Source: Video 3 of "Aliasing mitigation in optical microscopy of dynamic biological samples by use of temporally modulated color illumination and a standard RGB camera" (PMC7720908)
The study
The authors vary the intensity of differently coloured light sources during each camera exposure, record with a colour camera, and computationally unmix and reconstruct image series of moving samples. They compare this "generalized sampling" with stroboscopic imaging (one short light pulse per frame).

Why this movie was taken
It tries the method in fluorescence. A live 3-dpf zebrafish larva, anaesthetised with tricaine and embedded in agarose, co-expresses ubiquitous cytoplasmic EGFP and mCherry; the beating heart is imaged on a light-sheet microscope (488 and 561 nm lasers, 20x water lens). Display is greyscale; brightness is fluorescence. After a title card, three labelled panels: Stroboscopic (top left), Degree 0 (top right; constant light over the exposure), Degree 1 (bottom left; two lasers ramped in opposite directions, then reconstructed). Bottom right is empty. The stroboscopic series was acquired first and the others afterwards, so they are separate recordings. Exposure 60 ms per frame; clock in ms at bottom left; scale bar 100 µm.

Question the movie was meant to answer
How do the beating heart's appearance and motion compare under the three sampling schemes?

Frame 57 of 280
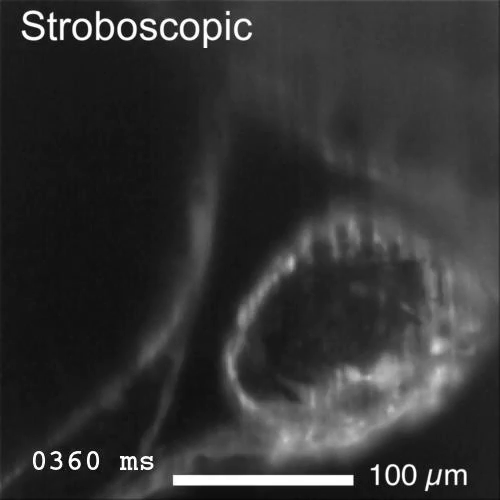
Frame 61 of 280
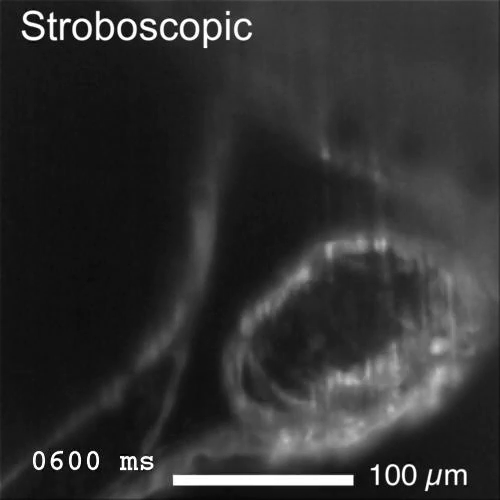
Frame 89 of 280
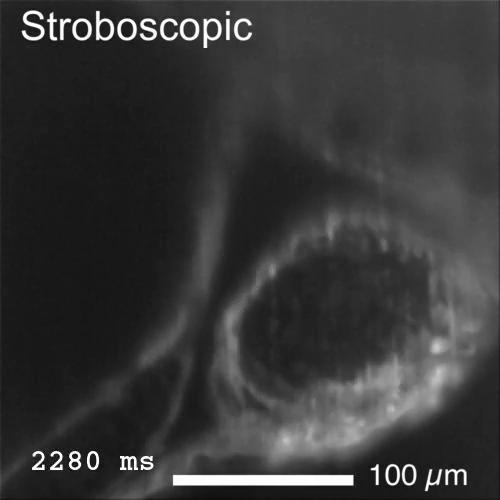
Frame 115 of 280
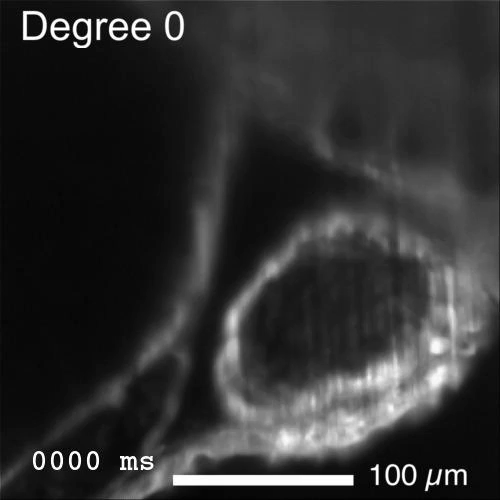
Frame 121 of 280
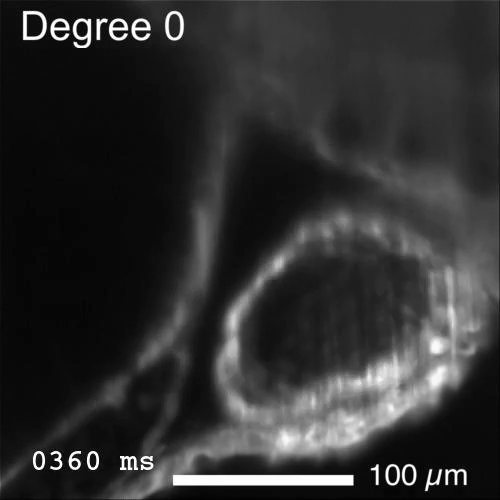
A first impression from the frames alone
An inner layer lifts off the wall on repeated beats and encloses a pocket darker than the lumen. Seen: a thin arc or flap stands off the free end during narrowing and recoil and is lost near the broadest phase (clear in 61, 80, 120, 125, 144, 187, 192, 208 and 217). It recurs in all three separate recordings, so it is not made by reconstruction, though Degree 1 may deepen the pocket. The pocket looks darker than the lumen, which suggests it lacks the hazy fluorescence of blood. Known: at this age extracellular matrix can separate endocardium from myocardium, and valve leaflets are forming. Inference: the endocardium buckles off the myocardium when the wall shortens and is pressed back when it stretches. A valve leaflet or a fold crossing the light sheet fits nearly as well.

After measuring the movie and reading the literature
Heart's inner layer parts from wall each beat
At one corner of one chamber in one 3-day-old zebrafish heart, a thin inner line lay further from the outer wall at the narrowest phase than at the broad phase in 5 of 5 beats measured with short light flashes; this is what the gel between the heart's two layers is known to do in chick embryos, but neither the line nor the gap was identified here.

Two things first. The claim that the pocket is darker than the lumen failed: with lumen regions away from the walls, the pocket averaged 4.0 grey levels brighter in the stroboscopic series and 1.7 brighter in Degree 0, and was below every lumen region in 1 of 25 and 0 of 12 frames. Only reconstructed Degree 1 is darker on average (8 of 17 frames), and dark rims there also lie outside the moving wall. Second, the tests that would identify the layer (separate labels, matrix sensor, blood tracer, z-stack) cannot be run on this movie.

What is seen is a thin dim line inside the lower-left wall of one chamber in one fish. It recurs in all three recordings, including the stroboscopic one with a single short pulse per frame (Fig. 2a), so reconstruction does not create it. A detector found an inner line in 90 of 117 frames there and in 19 of 117 across the upper-left wall.

Its distance from the wall changes with the beat. In the stroboscopic series it was wider at the narrowest phase than at the broad phase in 5 of 5 beats, 14-15.5 against 7-10 um. In Degree 0 only one beat had both values, and it agrees; in the other four no second line is seen at the broad phase. In Degree 1 two of three measurable beats agree and one is reversed. Correlation with chamber width is clear in the stroboscopic series, weaker in Degree 1 and not significant in Degree 0. The gap also stays wide as the chamber reopens, 11-16 um at a width of 44 um against 7-10 um at 46 um, so width alone does not set it.

The best reading, just under even odds, is endocardium over a local pad of cardiac jelly or cushion matrix. Jelly is known to thicken in systole and thin in diastole, mainly from chick tubes (PMC6463132), and matrix persists at this stage in zebrafish (PMC11266798). Detachment or buckling is not shown. A trabecular recess is a serious rival, since 3-dpf spaces are of similar size (PMC9203006); a valve flap or another region crossing the light sheet also remains possible.

The source paper pictures the flap in Fig. 7 without comment and does not discuss anatomy. Its transmission movie cannot resolve the layer. This is probably a new case of a known kind, of modest interest.

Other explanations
Trabecular recess or muscular ridge seen edge-on, blood or plasma in the recess: about 22%. For: published 3-dpf intra-trabecular spaces are 12.5 x 8.7 x 21.7 um and are squeezed each beat (PMC9203006); pocket as bright as lumen. Against: arc much dimmer and thinner than the wall, spans the pocket in some phases; ventricle not established. A squeezed space might be expected to shrink at systole rather than widen (inference). Untested here.

Valve leaflet or cushion at an opening: about 15%. For: flap-like shape attached at the lower side in frames 57, 63, 69, 125; right age; wide in early widening, as a flow-driven flap could be. Against: joined at both ends in other phases; lies against a wall bordering the pericardial space, with no visible opening.

Another wall region or fold crossing the light sheet: about 13%. For: single plane, abrupt wall brightness changes, and a gap not set by width alone. Against: both lines can be followed through the phase averages. Cannot be excluded without z.

Artefact as source of the arc: about 5%. Against: present with one short pulse per frame (Fig. 2a) and in Degree 0, neither of which uses multi-frame reconstruction; rare at the upper-left wall, which also moves. The dark pocket in Degree 1 is most likely partly undershoot (multi-frame reconstruction, Fig. 2c; dark rims also outside the wall in frames 187 and 200); this was not modelled.

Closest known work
Nearest: PMC6463132 (opened in passages), review of cardiac jelly in vertebrate embryo hearts, mainly chick; jelly is thickest at end-systole, thinner in diastole, and unevenly distributed. Same: local layer gap wider in the narrow phase. Differs: early tubular hearts with identified layers. What is left as new is only the stage, species and one-corner location, and only if the line is endocardium.

PMC11266798 (opened): zebrafish matrix between layers, 50-98 hpf. Same: stage and matrix. Differs: stopped hearts, no within-beat change.

PMC8752364 (opened): regionalised zebrafish cardiac matrix by light sheet. Same: local thickening. Differs: earlier heart tube, hearts stopped for morphology.

PMC9203006 (opened): 3-dpf zebrafish intra-trabecular spaces of similar size, squeezed each beat. Same: stage and scale. Differs: blood-side spaces.

PMC13025464 (valve review) and PMC3751826 (endocardial motion and flow) were seen only as search results.

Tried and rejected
Fan-of-rays arc detector picked unrelated peaks and its lumen areas were contaminated; used only for the scale, 0.415 um/px. Five-ROI pocket darkness included a lumen ROI near a bright wall; replaced by four ROIs, which removed the remaining Degree 0 effect. Distance-matched wall control gave a mixed result, reported above. A claim of no hysteresis was dropped, because widening and broad phases differ at similar width; the direct test had too few narrowing frames. Video 2 could not resolve the layer. Searches for within-beat endocardial separation in zebrafish returned no direct match; the search covers open titles and abstracts only.

